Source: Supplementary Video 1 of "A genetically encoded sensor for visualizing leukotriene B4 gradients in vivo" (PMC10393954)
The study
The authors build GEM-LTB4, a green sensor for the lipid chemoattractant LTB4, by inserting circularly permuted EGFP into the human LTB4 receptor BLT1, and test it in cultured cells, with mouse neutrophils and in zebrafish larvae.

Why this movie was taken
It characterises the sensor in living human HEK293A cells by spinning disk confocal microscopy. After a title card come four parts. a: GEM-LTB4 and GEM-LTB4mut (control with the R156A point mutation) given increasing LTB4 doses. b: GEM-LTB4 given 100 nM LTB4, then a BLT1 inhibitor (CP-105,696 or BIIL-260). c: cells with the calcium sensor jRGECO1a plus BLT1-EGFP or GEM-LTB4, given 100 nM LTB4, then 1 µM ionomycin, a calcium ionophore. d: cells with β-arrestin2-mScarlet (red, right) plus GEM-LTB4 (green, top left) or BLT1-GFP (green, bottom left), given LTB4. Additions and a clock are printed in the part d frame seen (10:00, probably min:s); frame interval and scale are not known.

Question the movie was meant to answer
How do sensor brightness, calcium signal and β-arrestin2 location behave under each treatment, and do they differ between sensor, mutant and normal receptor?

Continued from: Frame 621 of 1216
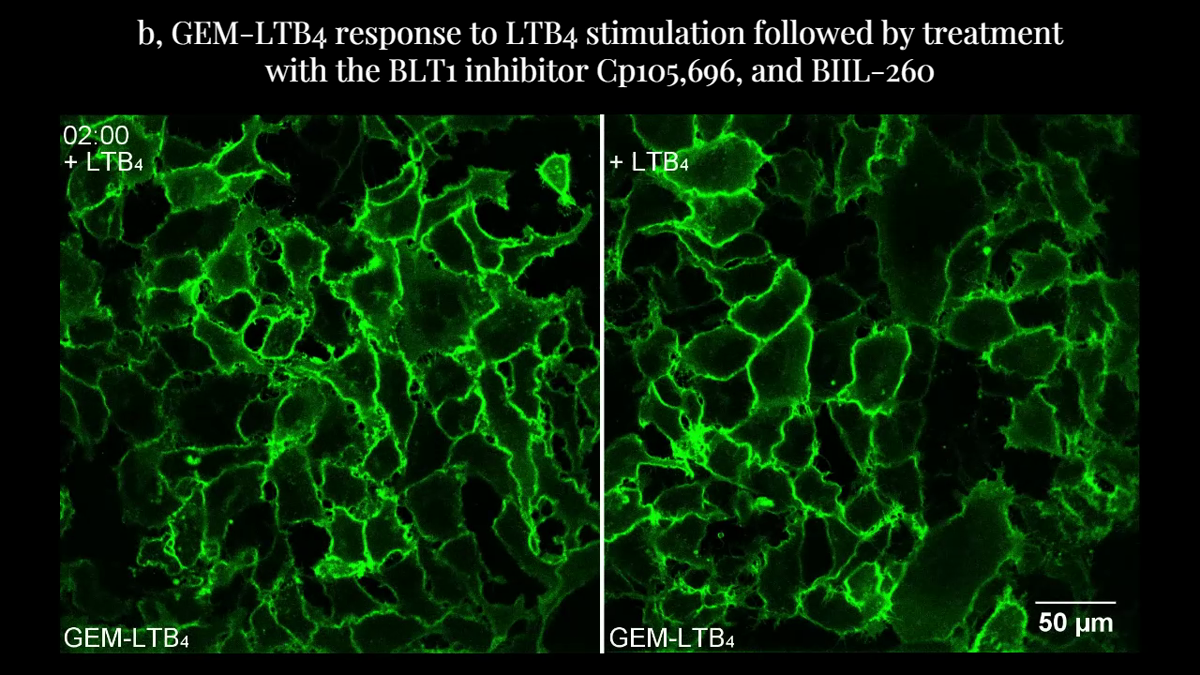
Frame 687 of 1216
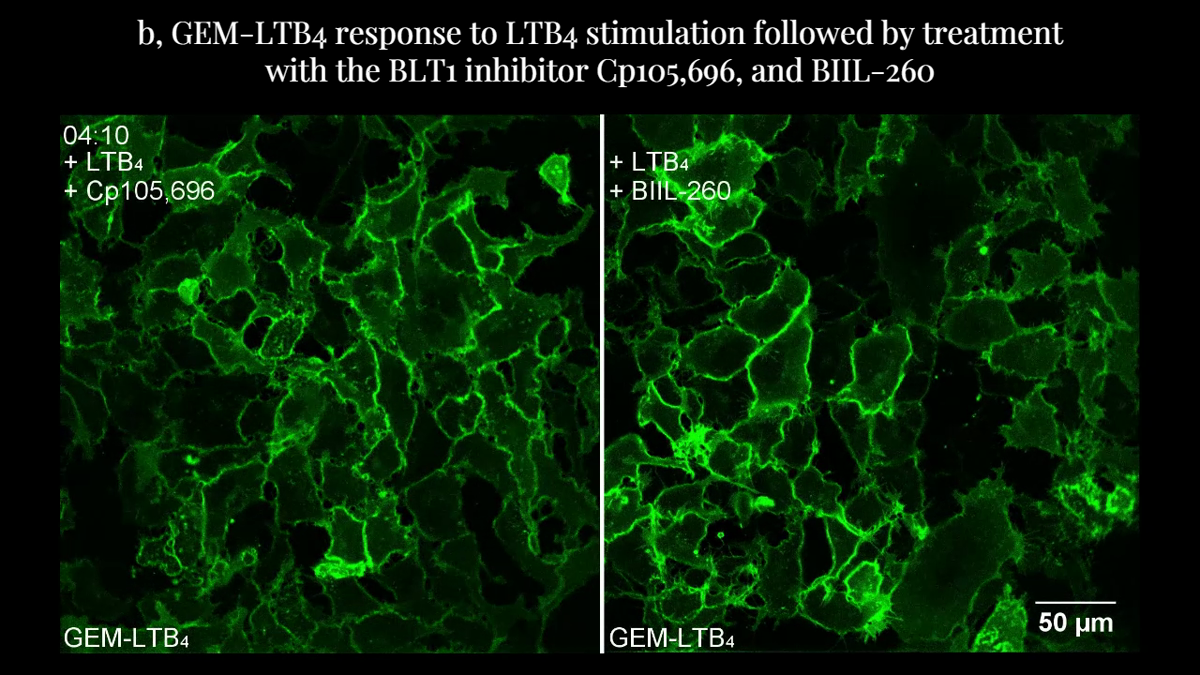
GEM-LTB4 begins to switch off once a BLT1 antagonist is present, so its activation looks reversible. Under LTB4 alone, both fields stay bright, with borders losing only about 10% from their peak by 03:50. Both inhibitors are first marked at 04:00. The CP-105,696 cells already dim in that frame and have lost about 70% of their LTB4-driven gain by 04:10, along borders, contacts and protrusions, in strong and weak expressers alike. The outlines stay in place, which favours surface receptors returning to the inactive shape over their removal. As LTB4 leaves, the antagonist probably occupies the receptor and blocks rebinding, so much of the bound LTB4 must release within about twenty seconds.

The BIIL-260 cells show no net fall at 04:00 and have lost only about a quarter of their gain by 04:10. They respond less uniformly: many borders weaken, while some protrusion-rich clusters and rounded cells stay bright or brighten. A focus shift on addition could contribute there, as could slower antagonist arrival or binding. The label appears at the same clock time in both fields and both drugs were used at 1 µM, but mixing may differ, so one pair of recordings cannot rank them.

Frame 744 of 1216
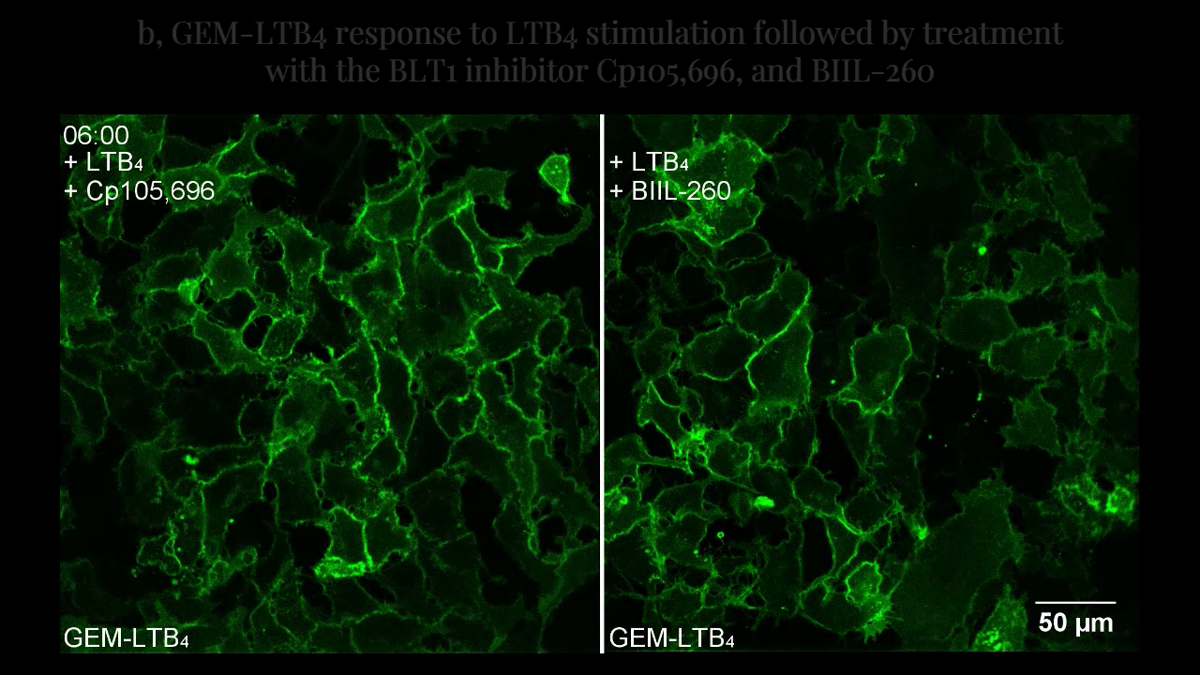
GEM-LTB4 now switches off in the BIIL-260 cells too, only more gradually. Between 04:10 and 05:00 their borders, contacts and protrusion-rich clusters lose most of their LTB4-driven gain, then decline more slowly to 06:00; half the gain is gone by roughly 04:25, compared with about 04:05 for CP-105,696. The cells that had stayed bright also dim, so the uneven response noted earlier looks like delay rather than resistance. In the CP-105,696 cells most of the fall had already happened, and a smaller tail continues.

By 06:00 the CP-105,696 borders are back at or slightly below their level just before LTB4, and the BIIL-260 borders are within about a tenth of theirs. Slow bleaching probably helps a little, because borders also declined modestly under LTB4 alone, but the switch-off is near complete.

Outlines persist without obvious new internal spots, so receptors most likely return to the inactive state in place. LTB4 is probably still in the bath, so each antagonist must keep it from rebinding. If LTB4 release were the only limit, both fields should fall alike; the lag probably reflects BIIL-260's mixing, access or binding.

Rounded cells keep strong internal signal, probably receptor that neither ligand nor inhibitor controls.

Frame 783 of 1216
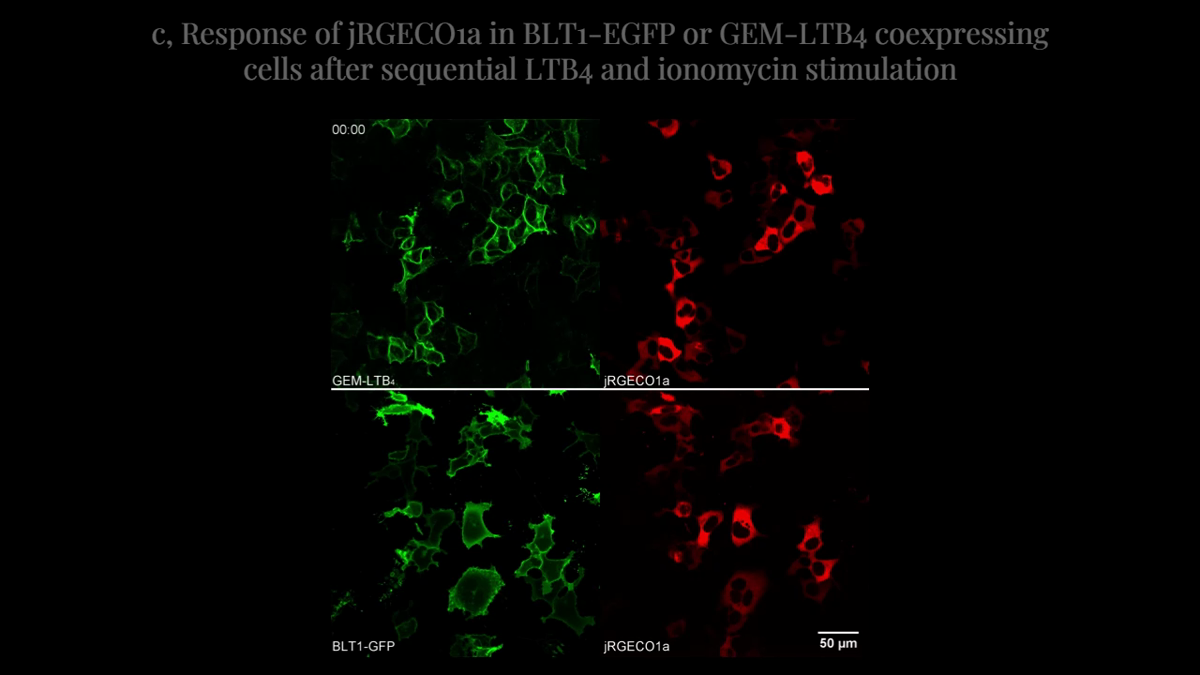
The system is at rest in new HEK293A cells, and the question shifts from whether the receptor senses LTB4 to whether it passes the signal on. At 00:00, with nothing added, GEM-LTB4 and BLT1-EGFP both outline cell borders, so each is placed to meet ligand. EGFP on normal BLT1 should report its amount and location, not its activation.

jRGECO1a fills the cytosol and leaves the nuclei dark, probably because it carries a nuclear export signal. Its uneven brightness mixes expression with resting calcium, so only changes within each cell will count. Many cells carry both proteins, but some show mainly one, and only co-expressing cells test coupling.

If BLT1 couples, its G proteins should activate phospholipase C, and IP3 would open calcium channels in the ER. A GEM-LTB4 cell that stays flat with LTB4 but responds to ionomycin would show impaired signalling rather than a failed calcium sensor. Some GEM-LTB4 cells already have bright jRGECO1a, which could hide part of a rise.

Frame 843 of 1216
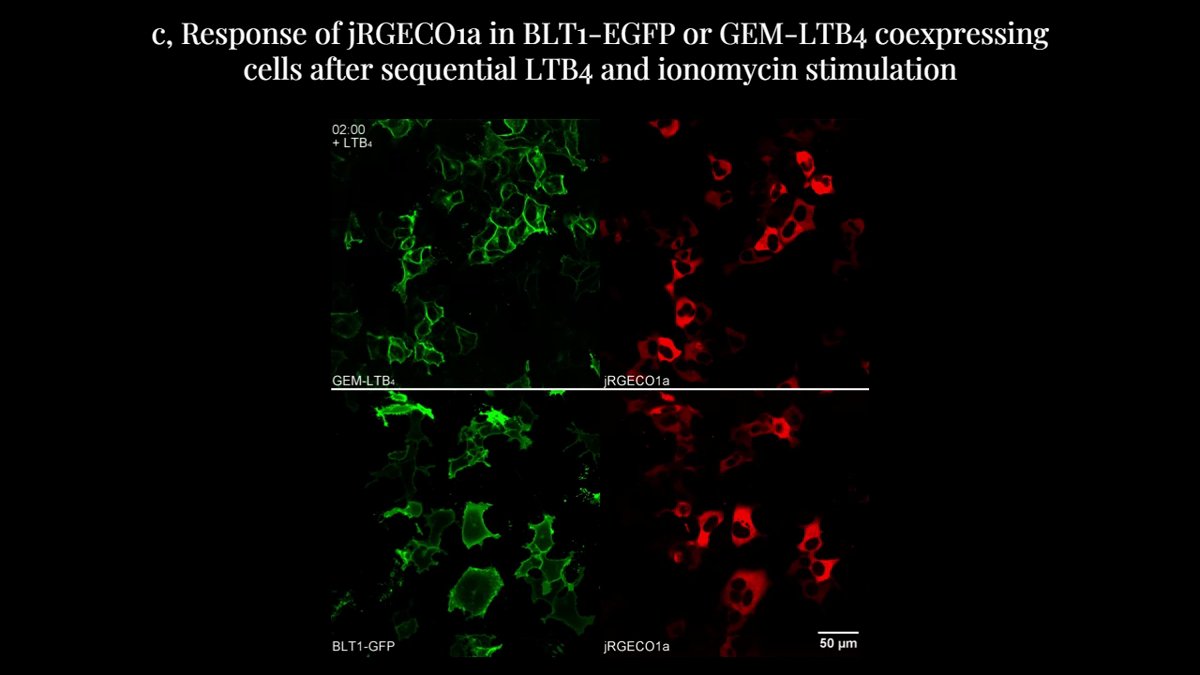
Normal BLT1 appears to begin signalling to calcium as LTB4 arrives. After a steady baseline from 00:00 to 01:40, jRGECO1a brightens between 01:40 and 02:00, when LTB4 is first marked, most clearly in the large, flat BLT1-EGFP cell. The rise spreads through its cytosol while its nuclei stay dark and the receptor outline remains in place, so a shape or focus change is an unlikely cause. Probably G proteins activate phospholipase C and IP3 releases calcium from the ER. Other BLT1-EGFP cells change less, perhaps because they couple weakly, respond later or were already near the display maximum.

GEM-LTB4 cells show no clear jRGECO1a rise, as expected if the inserted barrel impairs coupling. However, their sensor brightens little, if at all, by 02:00, unlike the strong steps in earlier parts. LTB4 may only just be reaching them, so their calcium silence is not yet evidence of failed signalling.

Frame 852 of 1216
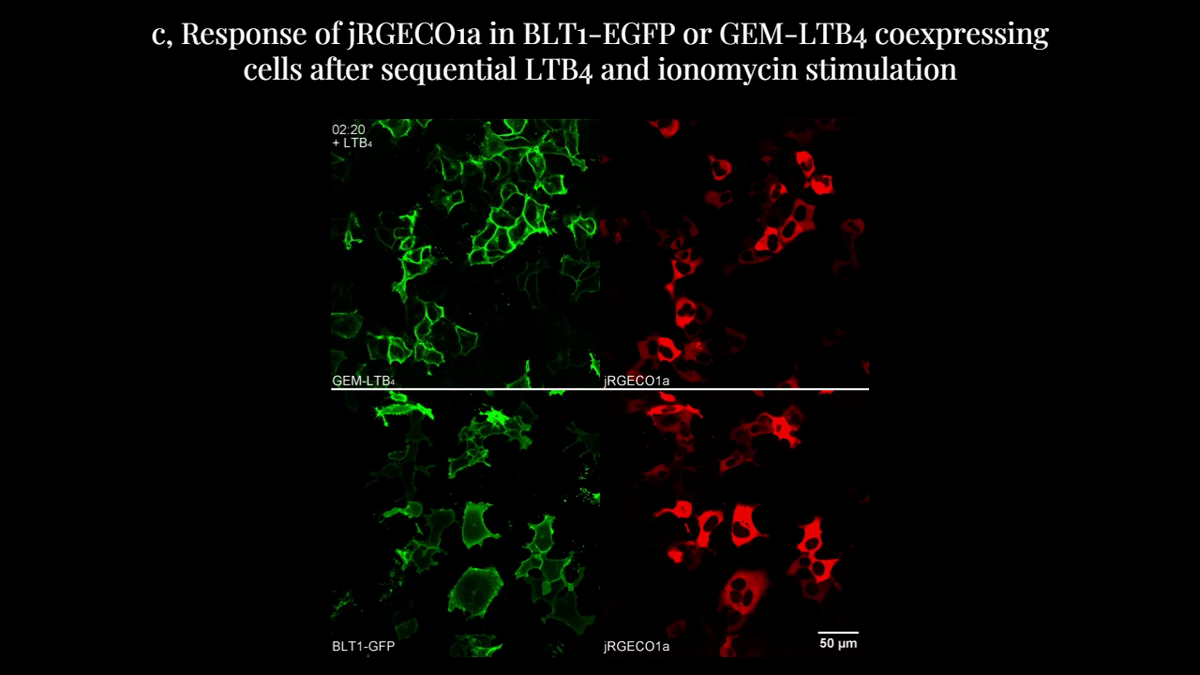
Normal BLT1 fires a brief calcium pulse in nearly all the cells shown, whereas LTB4-bound GEM-LTB4 does not. By 02:10 jRGECO1a has risen sharply across the BLT1-EGFP field, including cells that were barely visible at 02:00, so those slower cells were delayed rather than poorly coupled. By 02:20 many have dimmed, including the large flat cell, while several others stay bright. A pulse this short fits a burst of IP3-driven ER release; pumps then probably clear the cytosol as the IP3 channels close, and receptor desensitisation may contribute. BLT1-EGFP keeps its surface outline and brightness, so the pulse is not receptor loss.

GEM-LTB4 meanwhile brightens along borders and contacts through 02:20, showing that ligand has reached and bound it, yet jRGECO1a in these cells stays flat. This removes the earlier doubt about ligand arrival and supports impaired G-protein coupling, probably through steric hindrance by the inserted barrel. Ionomycin must still show that their calcium sensor can respond.

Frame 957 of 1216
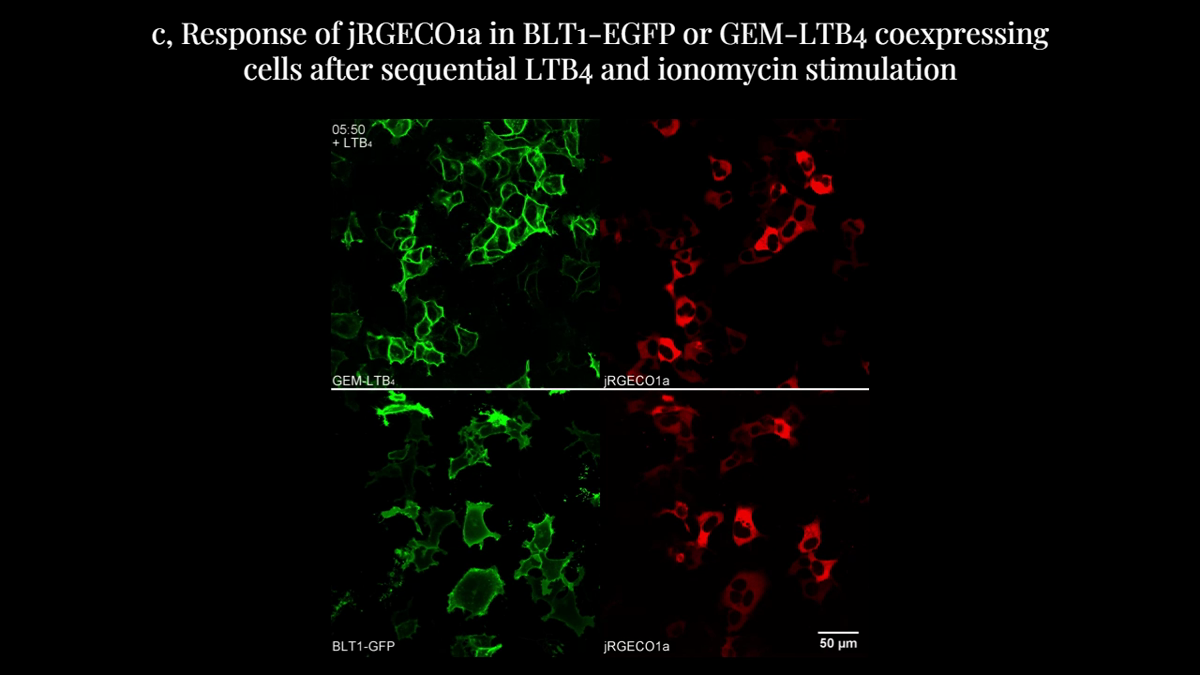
BLT1-EGFP cells end their calcium pulse although LTB4 remains marked, so receptor signalling or calcium release has shut down without any marked removal of ligand. jRGECO1a falls sharply from 02:20 to 02:50, drops a little more by 03:30, then stays nearly level to 05:50 with no second pulse. The cells that were still bright at 02:20 mostly follow, so they were slower to recover. A few keep strong signal, probably from high expression or incomplete recovery.

Pumps in the ER and plasma membrane probably clear the calcium, while receptor desensitisation, closing IP3 channels or depleted stores could prevent another burst. BLT1-EGFP still outlines the cells without clear new internal spots, so bulk receptor loss is an unlikely cause.

GEM-LTB4 stays bright at cell borders for the same three and a half minutes, yet its cells' jRGECO1a remains flat. A merely delayed calcium response is now less likely; ionomycin is still not marked.

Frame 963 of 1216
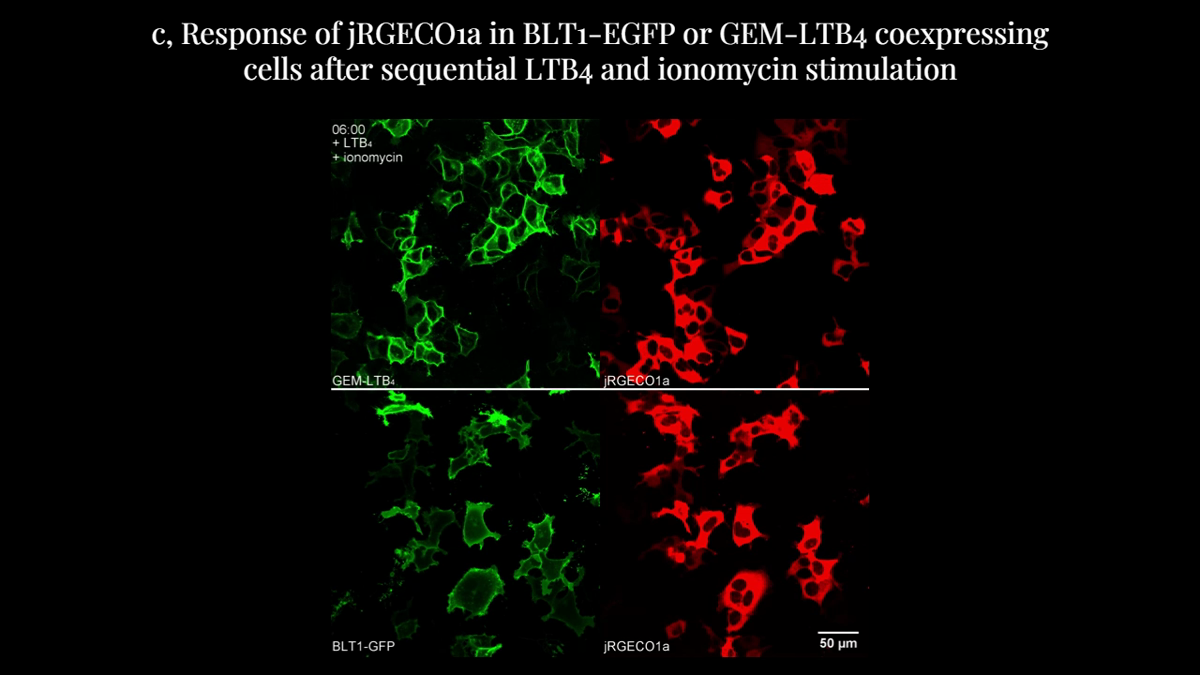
Ionomycin now raises cytosolic calcium without needing the receptor, and the GEM-LTB4 cells prove fully able to report it. Between 05:50 and 06:00, when ionomycin is first marked, jRGECO1a brightens steeply in nearly all cells of both fields, including GEM-LTB4 cells that stayed flat through almost four minutes of LTB4. Their silence was therefore not a failed or already saturated calcium sensor. With ligand binding shown by the bright membranes, the block most likely lies between the receptor's shape change and calcium release, probably at G-protein coupling.

Ionomycin carries calcium across membranes, probably both from internal stores and from the medium, so this rise does not show whether BLT1-EGFP cells had depleted their ER. Many cells reach the display maximum, so rise sizes cannot be compared.

GEM-LTB4 and BLT1-EGFP keep their surface outlines during the surge. BLT1-EGFP brightness does not change, but the GEM-LTB4 signal steps up by about 9% at borders in the same ten seconds and also fills interiors that carry jRGECO1a with little receptor. Spill of the brightened jRGECO1a into that channel is the likeliest cause, so this frame cannot show whether the sensor itself responds to calcium.

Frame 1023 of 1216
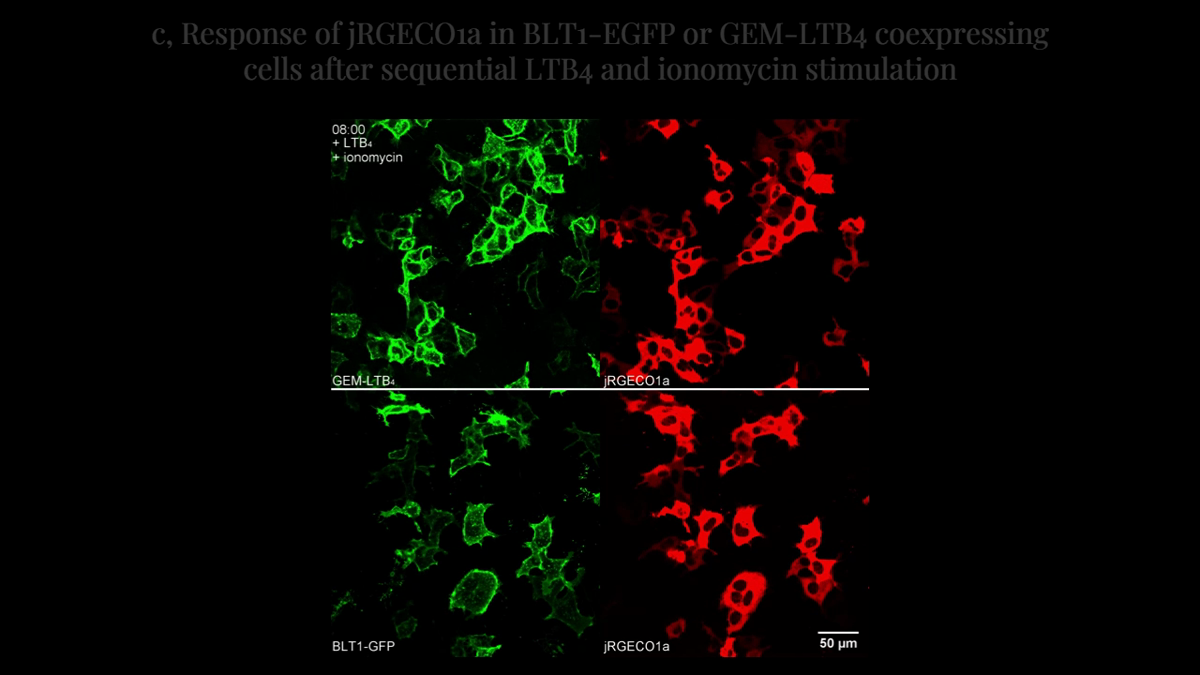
Ionomycin keeps cytosolic calcium high, unlike the brief receptor pulse: jRGECO1a stays strong in both fields from 06:00 to 08:00, falling only about 5% overall. The ionophore probably keeps carrying calcium in faster than pumps can remove it, although display saturation could hide a partial decline.

Sustained calcium also seems to disturb the cell surface. BLT1-EGFP changes from a smooth sheet to a sharper rim with a speckled interior, beginning around 06:20 to 06:30 and growing to the end, in the large flat cell and its neighbours. GEM-LTB4 cells gain thicker borders and grainy internal signal somewhat later, from about 06:50. Calcium-driven remodelling of cortical actin and membrane traffic could do this, though a focus change from altered cell height is possible.

GEM-LTB4 also brightens by a further tenth or so at its borders and more inside cells, while BLT1-EGFP borders lose a few percent. This second rise comes while jRGECO1a is level or falling, so spill from the calcium sensor cannot explain it. A delayed effect of calcium, pH or membrane rearrangement on the sensor remains possible. Because receptors in both fields redistribute, the speckles do not show ligand-driven internalisation.

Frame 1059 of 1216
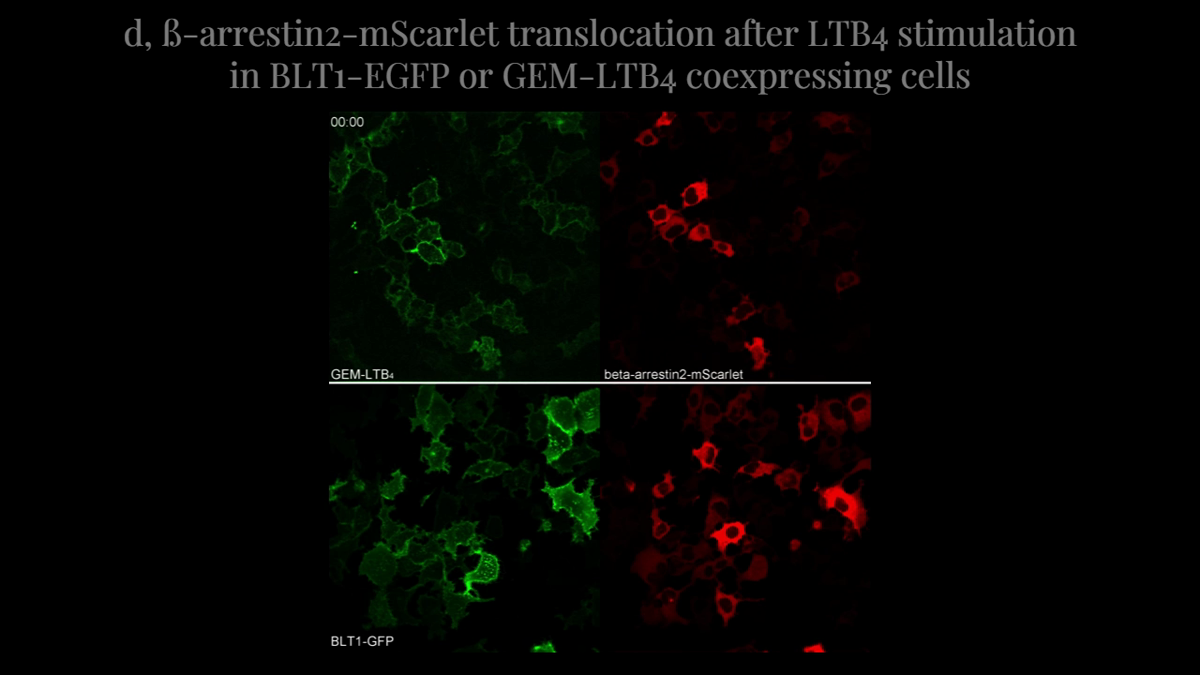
The system is at rest again in new HEK293A cells, and the test moves to the second output of BLT1, arrestin recruitment. At 00:00, with no addition marked, β-arrestin2-mScarlet lies diffusely in the cytosol and leaves most nuclei dark, without visible enrichment at cell borders. In other work β-arrestin2 carries a nuclear export signal, which probably explains the dark nuclei. Unstimulated receptors thus hold little arrestin.

GEM-LTB4 and BLT1-GFP both outline cells, so each could recruit it. Some strong BLT1-GFP cells already contain bright spots, probably receptor in endosomes or the secretory pathway, or in membrane folds. Spots in the receptor signal alone will therefore not prove internalisation; new spots, or arrestin joining them, would.

Recruitment should draw arrestin from cytosol to membrane, and show best in cells with abundant receptor and modest arrestin, where the free pool can be depleted. Arrestin levels vary greatly, so each cell is its own control.

